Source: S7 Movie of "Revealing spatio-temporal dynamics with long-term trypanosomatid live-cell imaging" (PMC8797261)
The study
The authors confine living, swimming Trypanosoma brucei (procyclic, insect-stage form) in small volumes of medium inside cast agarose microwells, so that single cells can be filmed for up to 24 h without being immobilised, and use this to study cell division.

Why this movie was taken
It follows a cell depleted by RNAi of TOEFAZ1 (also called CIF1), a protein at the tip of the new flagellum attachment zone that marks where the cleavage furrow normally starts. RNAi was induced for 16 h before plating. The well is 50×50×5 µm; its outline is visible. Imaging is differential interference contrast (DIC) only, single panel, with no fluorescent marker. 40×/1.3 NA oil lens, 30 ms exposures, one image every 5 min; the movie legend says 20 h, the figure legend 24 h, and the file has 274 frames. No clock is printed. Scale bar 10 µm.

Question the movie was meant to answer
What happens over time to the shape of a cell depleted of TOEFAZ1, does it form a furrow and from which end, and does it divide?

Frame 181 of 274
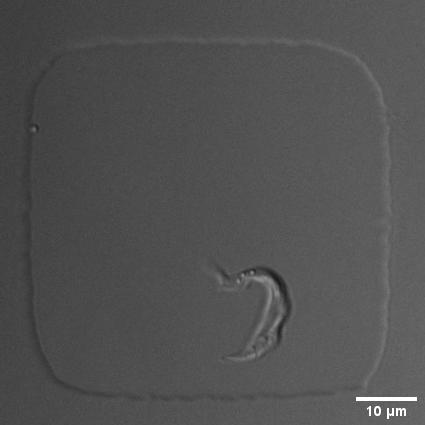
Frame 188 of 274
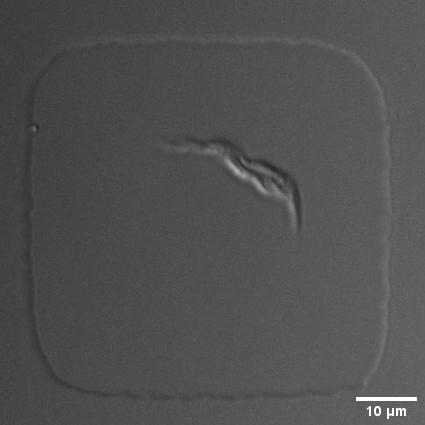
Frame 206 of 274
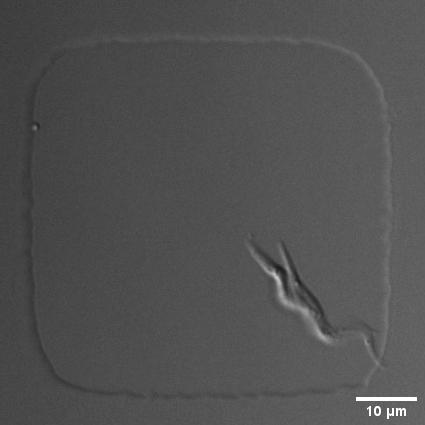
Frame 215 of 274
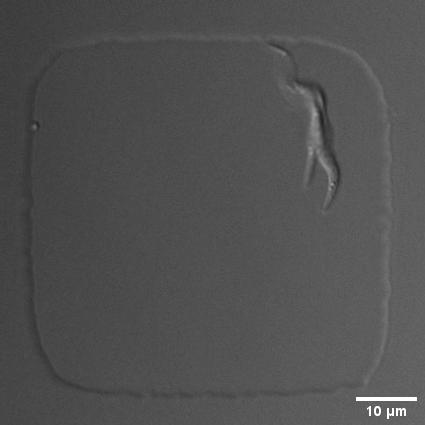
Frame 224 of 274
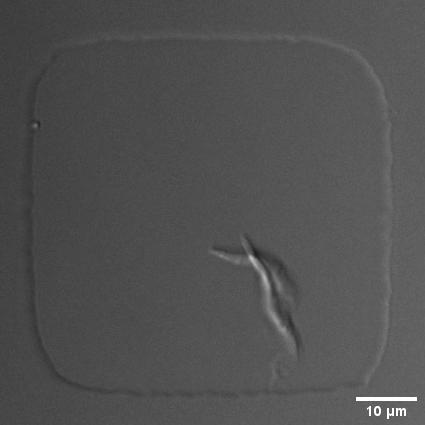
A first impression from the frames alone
A second front end appears at the anterior shortly before the posterior prongs are plain. In frame 203 the cell still closes to one posterior point, but its broad front has two parts: a blunt end, and a narrower part leading into the flagellum. The notes record similar fronts in frames 190 and 200, while frames 204-206 first show two plainly separate posterior prongs. If the blunt end is a daughter's anterior, the cell had partly freed its normal start site before the posterior opened. The order would then be a short anterior separation that stalls, followed by posterior separation, not a simple reversal of direction. Residual TOEFAZ1, or ordinary shaping of the new anterior end without a furrow, could produce it. A new flagellum tip or a folded flank remains a real alternative.

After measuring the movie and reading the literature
Two-part front is probably a stalled division fold
In the one cell filmed, two side-by-side front parts show briefly before the tail visibly splits, but no open gap is seen between them and a second tail point may already be forming, so the movie does not show that the front separated first.

A procyclic trypanosome divides lengthwise. A fold first forms between the old and new flagella, and the cut then runs from the front of the new daughter towards the back. Without TOEFAZ1 the cut is not properly started, and some cells show a split back end. The first reader suggested that this cell had briefly freed its front before the back opened.

The limits come first. This is one cell, and DIC cannot show whether the surface behind the blunt front is continuous. My gap test is a substitute; it passed five of six known forks and was not run on the control.

The shape is partly real. Frame 203 shows two parallel limbs, about 2.6-2.9 µm apart, one leading into the flagellum and one ending bluntly. Two-part or free-looking fronts occur, by eye, in 4 of 17 flagged frames. Two plain prongs at the back appear in 204-206.

Two steps of the argument are not shown. First, separation. In five posterior forks 17-47% of cuts between limbs reach medium-level signal; in frame 203 only 1% do, rising to 4% at its front, and the fronts of 190, 191 and 200 give 0-1%. Against this, the visible fork in 250, spaced much like 203, also gives only 2%. A wide gap is unlikely; a narrow one is not excluded.

Second, order. In 187-191 the cleft already runs far back, and in 191 and 199 one limb seems to end in its own posterior point (by eye). The gap test supports this at 199 (15%) but not at 191 (0%). With a rolling cell at 5 min per frame, the sequence cannot be settled.

A fold fits better. The paper marks this cell's fold at 150, 930 and 970 min and posterior furrowing at 1015 min, about frame 204; such folds last 615 min on average. Wheeler 2013 shows that a procyclic fold already outlines two daughters and two posterior ends, with its front where new-flagellum attachment ends. A blunt front shoulder is then expected before any cut (inference). In the one control division of S2 a freed front leads to separated ends within about 5 min.

The paper does not describe a blunt second front here, but reports three depleted cells of 71 with stalled anterior furrows. A stalled front separation remains possible, at about 15%, or 12% for the full two-step order. Later front flaps (217, 225, 231, 257) would fit it too. S8 cannot resolve the order, and the original posterior-route papers could not be opened.

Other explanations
1. Short real anterior separation that stalls, posterior fork later. About 0.15. For: free-looking ends in 190, 200, 203; later flaps; 3 of 71 cells in the paper had a non-productive anterior furrow. Against: no resolved gap; order insecure because of 187-199. Test needed (membrane or FAZ-tip marker) not available.

2. New flagellum tip alone lifting off the cell. About 0.12 as the whole explanation. For: the thin tapering line in 190. Against: the blunt limb in 203 is body-wide.

3. Bend, overlap or defocus only. About 0.08. For: the cell rolls between 5-min samples and DIC contrast depends on pose. Against: two limbs recur in many frames and poses.

4. Splice or repeated frames: excluded.

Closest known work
Nearest: PMC8797261 (source, opened). Same cell; it reports the long-lived fold and then the posterior fork, and separately 3 cells with stalled anterior furrows. Left as new: only the untested idea that both happened in one cell.

PMC4159584 (Wheeler 2013, passages opened): the fold defines two daughters and two posteriors before furrowing; its front is where new-flagellum attachment ends. Same anatomy, unperturbed cells.

PMC6495339 (passages opened): states that procyclic CIF1 or CIF2 knockdown gives a posterior furrow along the same fold, citing Zhou 2016.

PMC9117871 (KLIF, passages opened): furrows from the front that stall late; a different protein.

PMC9532997 (passages opened): background only.

Not openable: Zhou 2016 (PMC4812729), Zhou and Li 2016 (PMC5026810), McAllaster 2015 (PMC4551316), so a statement there is not excluded.

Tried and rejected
Inverse-DIC phase reconstruction: streaked, used only as a picture. Automatic cleft length along the shear axis: pose-dependent, misses plain forks (0 µm in 211 and 215) and scores 1.15 µm in both 203 and the forked 206, so it does not separate them. Flat-notch area: dominated by flagellum loops; uncleft frames 124 and 150 score 3.25 and 5.21 µm², so it does not discriminate. Gap RMS between paired limbs: kept, 5 of 6 forks pass. A medium-RMS sanity line and the 215 percentiles returned NaN and are not used. S8 crops round the diamonds were off-centre; full-well views replaced them. Not run: the gap test on the S2 control fold and furrow, and a blinded count of two-part fronts.

